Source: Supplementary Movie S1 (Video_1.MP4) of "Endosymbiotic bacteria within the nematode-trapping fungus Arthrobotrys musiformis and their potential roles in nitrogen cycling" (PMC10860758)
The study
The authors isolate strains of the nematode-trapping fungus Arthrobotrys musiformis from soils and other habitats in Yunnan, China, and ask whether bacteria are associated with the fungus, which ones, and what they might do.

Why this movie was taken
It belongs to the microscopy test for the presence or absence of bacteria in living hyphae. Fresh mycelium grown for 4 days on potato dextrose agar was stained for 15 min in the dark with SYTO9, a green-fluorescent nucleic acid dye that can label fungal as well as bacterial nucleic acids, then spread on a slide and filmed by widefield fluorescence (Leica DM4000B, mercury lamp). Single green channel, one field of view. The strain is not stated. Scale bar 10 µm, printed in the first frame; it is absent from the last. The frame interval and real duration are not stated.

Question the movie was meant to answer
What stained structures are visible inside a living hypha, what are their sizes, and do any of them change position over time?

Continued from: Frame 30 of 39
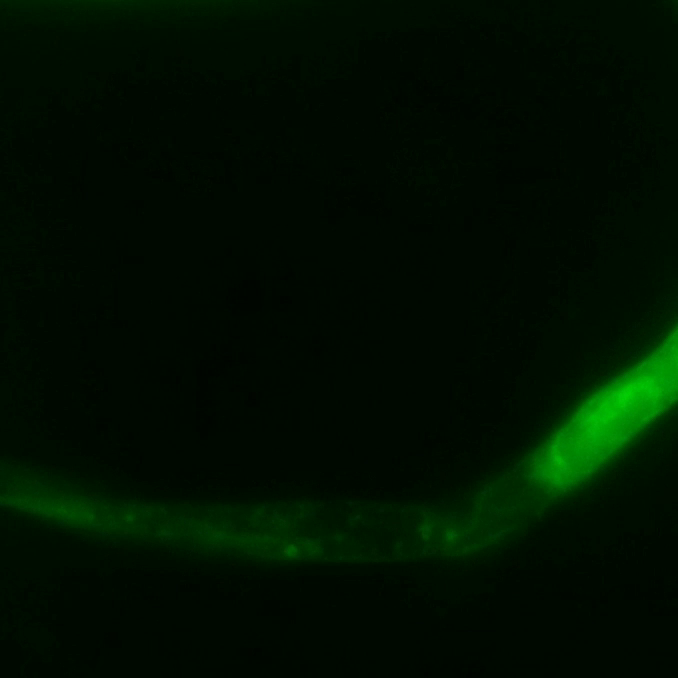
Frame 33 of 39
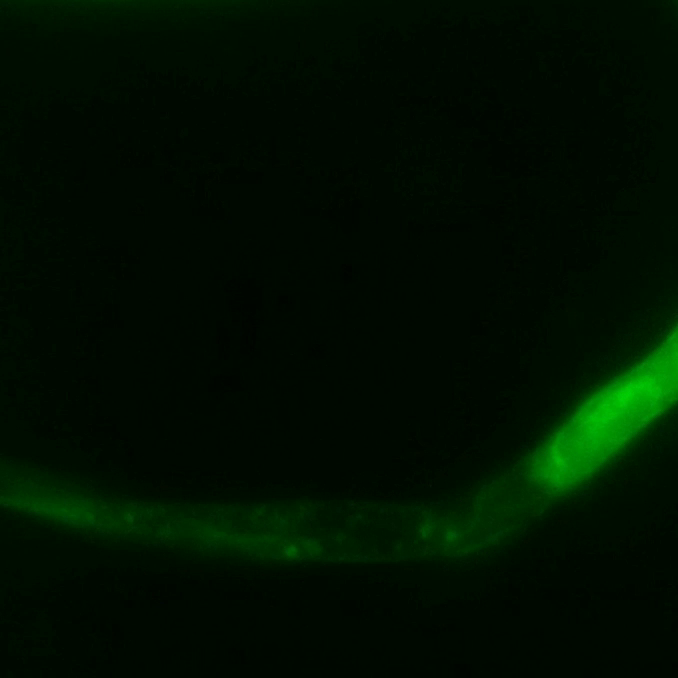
The hypha again transports none of its stained bodies along the compartment: the inner body at the bend, the lower-wall body and the small spot farther along keep their places to within what can be resolved. The smaller lobe of the outer body continues its return swing by about 0.3 µm and now merges with the larger lobe on the side away from the inner neighbour, so the body looks less clearly two-lobed. Nearby bodies do not shift with it, so this is again local turning or jostling in a confined space. The small spot has become slightly fainter and broader, which a small shift in depth or compression could explain.

The strongly stained stretch keeps its edge and internal band with no overall dimming, so nothing suggests that this cytoplasm is leaking or losing its stained nucleic acid. SYTO9 usually fades under continuous mercury-lamp light, so steady staining may also mean that the recording covers only a short time. If so, the stillness of the other bodies would be weak evidence that they are anchored or that the compartment is inactive, and neither it nor the moving lobe separates bacteria from fungal organelles.

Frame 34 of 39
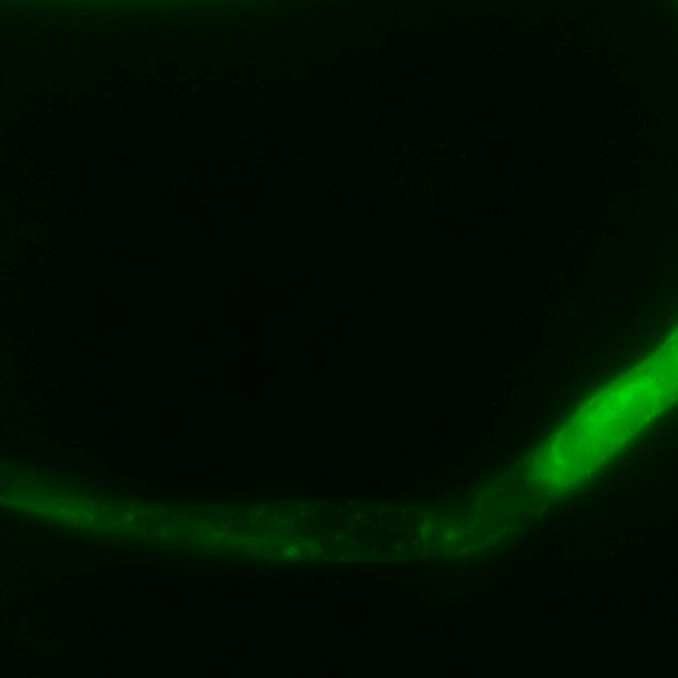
The hypha shows no resolvable movement over this single step. The outer body at the bend stays merged, with its smaller lobe on the side away from the inner neighbour. That neighbour, the lower-wall body with its faint companion and the small spot farther along all stay put, and the strongly stained stretch keeps its edge and internal band. The small spot is still slightly faint and broad at the same site, as would be expected of a body lying a little out of focus.

Fine specks among the dark, probably vacuolar spaces vary slightly in contrast, but they do not sharpen together and none follows a traceable path. They could still be real, weakly stained bodies in the thin cytoplasm around vacuoles. The surrounding medium shows no clearly resolved stained particle, so there is still no sign of many free bacteria.

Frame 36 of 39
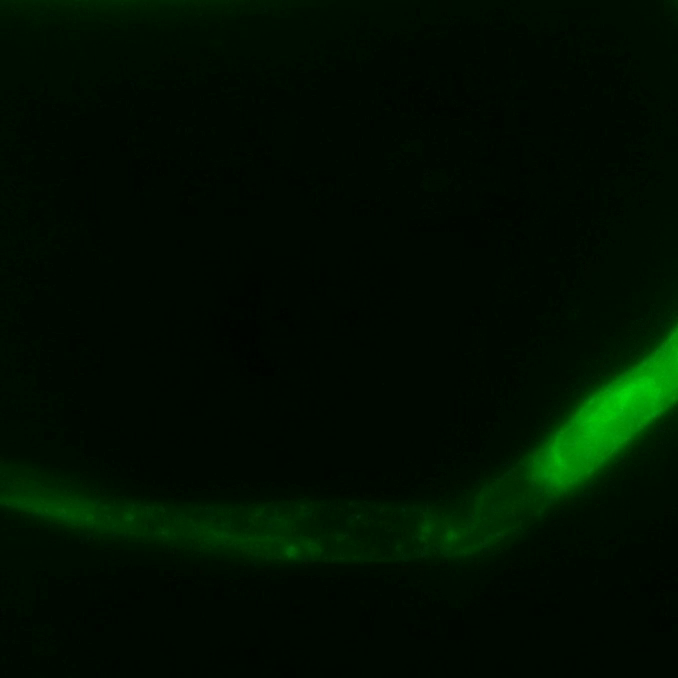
The hypha again carries none of its stained bodies along the compartment, but the outer body at the bend opens into two lobes once more. The smaller lobe stands off toward the lower wall, on the side away from the inner neighbour, having moved by roughly 0.3 µm. It lies almost opposite its mid-movie position, so the two-lobed form persists while its orientation changes. The inner neighbour and the small spot farther along keep their places, and the strongly stained stretch keeps its edge and internal band.

The companion is still next to the lower-wall body, at about the same spacing, although its outline has varied through the movie. That fits two confined bodies, or one body beside a patch of stained cytoplasm. Next to the mobile lobe at the bend, this steady pair suggests that bodies in the same compartment are not all equally free to move. Confinement would suit bacteria held in cytoplasm as well as fungal organelles, so their identity remains open.

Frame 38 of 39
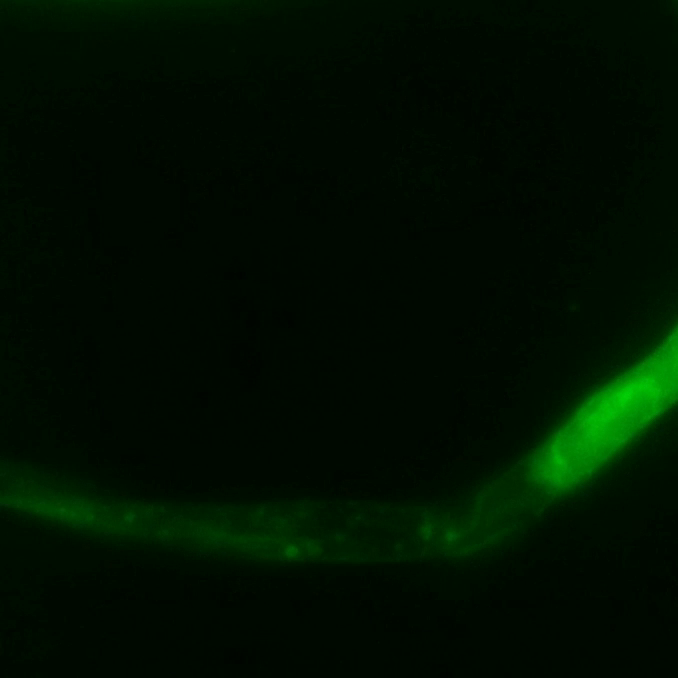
The hypha again transports nothing along the compartment: the inner body at the bend, the lower-wall body with its faint companion and the small spot farther along keep their places, and the strongly stained stretch keeps its edge. The smaller lobe of the outer body swings a second time, by about 0.3 µm, from the side away from the inner neighbour to point straight toward the lower wall. Repeated swings in both directions about a nearly fixed larger lobe strengthen the case for confined jiggling or turning.

Outside the hypha, a faint speck is again sharp beside the strongly stained stretch, this time about 0.8 µm from its earlier site and farther from the hypha. If it is the same object, it has moved, which argues against dirt fixed in the light path and fits a loose bacterium or stained fragment. It holds still over the last step, so nothing shows that it swims. My earlier statement that the medium holds no stained particles needs that qualification. It shows no bacterium leaving the hypha and does not identify the bodies inside.

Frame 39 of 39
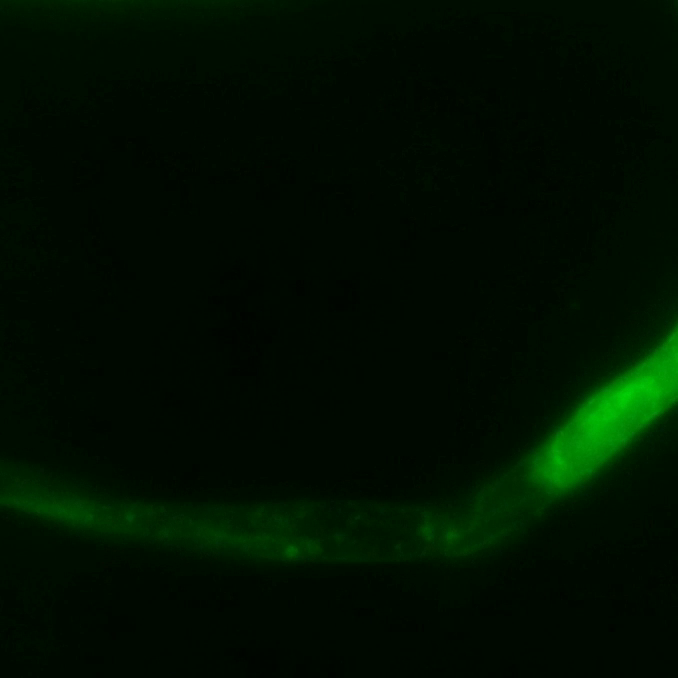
The hypha ends the movie with the inner body at the bend, the lower-wall body with its faint companion and the small spot farther along within about 0.15 µm of where they began. The smaller lobe of the outer body has moved another 0.2 µm or so and again leans toward the inner neighbour, so the outer body does not end in its starting orientation. The speck in the medium is slightly dimmer and has shifted by about 0.15 µm, too little to count as travel.

Over the whole movie, then, the compartment shows discrete stained bodies of roughly 0.5–1 µm and no demonstrated transport, streaming or exchange across the edge of the strongly stained stretch. One body does change locally: its smaller lobe swings from one side of the larger lobe to the other, back, and part of the way across again. Most bodies are probably confined in cytoplasm around vacuoles, while this lobe has room to pivot. Bacteria, compact nuclei and other nucleic-acid-containing organelles all remain possible; bacterial-specific probes or electron microscopy would be needed to separate them.

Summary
Hyphae of *A. musiformis* are divided by perforated septa, and motors, pressure-driven flow and vacuoles distribute their contents. SYTO9 reports nucleic acid, fungal or bacterial. In this hypha, about 4 µm wide, a strongly stained stretch meets a weakly stained one at a sharp edge, probably a septum. The strong stretch holds a curved band and a dimmer elongated core. The weak stretch holds strands around dark, probably vacuolar spaces, with discrete bodies at the bend and along the lower wall.

From frame 1 to frame 39 this arrangement persisted, with no demonstrated streaming, transport along the hypha or exchange across the edge. One body did move locally. At the bend, the smaller lobe of the outer body lay on the side away from its inner neighbour (frames 2–7), swung past the lower-wall side (frame 8) to face that neighbour (frames 14–27), swung back (frames 28–36), and began to return (frames 37–39). It crossed about 0.7 µm, while bodies nearby stayed within about 0.15 µm. A faint speck in the medium was sharp in frames 26–27 and again, about 0.8 µm away, in frames 37–39. Real time is unknown, and some frames are exact repeats (10–11, 16–17, 22–23; 28–29 nearly so), so no speed can be given.

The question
The movie answers partly. Frames 1, 8, 20, 30 and 39 show stained cytoplasm, thin strands and several discrete bodies, mostly about 0.5–1 µm across by the frame 1 scale bar; the two-lobed body at the bend is nearer 1.5 µm long. Widefield blur makes the smallest sizes upper limits, and bodies stuck to the outer wall are not excluded.

Position does change, but only locally. Comparing frames 6, 8, 20, 30, 35 and 39 shows the smaller lobe at the bend pivoting back and forth around a nearly fixed larger lobe. The inner body at the bend, the lower-wall body and the small spot farther along do not move resolvably, and the faintest specks cannot be tracked. The movie does not show whether any of these bodies are bacteria, mitochondrial nucleoids, compact nuclei or other organelles, and reversing movement on this scale could be passive. In *Fusarium oxysporum*, SYTO9 images of hyphae were labelled for both fungal nuclei and bacterial DNA, and an antibiotic-cured strain served as the comparison (PMC9051524); no such control is shown here.

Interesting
1. Staining changes abruptly between neighbouring stretches (all frames). A plugged septum might separate dense cytoplasm from a vacuolated compartment, or a damaged membrane might admit more dye. The contrast is certain, the cause is not. Wall and membrane dyes, propidium iodide and photobleaching recovery of a soluble cytoplasmic GFP across the edge would test this.

2. The smaller lobe at the bend pivots while its neighbours stay still (frames 6, 8, 20, 30, 35, 39). It could be a bacterium or organelle loosely tethered to another, or one lobed body turning in a pocket of cytoplasm or vacuole. I am confident of the movement and unsure of its cause or the body's identity; no division was seen. Timed imaging with and without ATP depletion or cytoskeletal inhibitors would separate passive from driven movement, and bacterial 16S rRNA FISH with electron microscopy of the same site would test identity.

3. The weakly stained stretch shows no obvious nucleus larger than the small spots, although SYTO9 should label nuclei. In the related *A. oligospora*, wild-type hyphal cells held 6–22 DAPI-stained nuclei (PMC6971104), so some of the spots here could be compact nuclei. Nuclei may also be out of focus or lost in an ageing compartment. My confidence is low. Histone-tagged fluorescent protein with confocal stacks and a viability dye would test it.

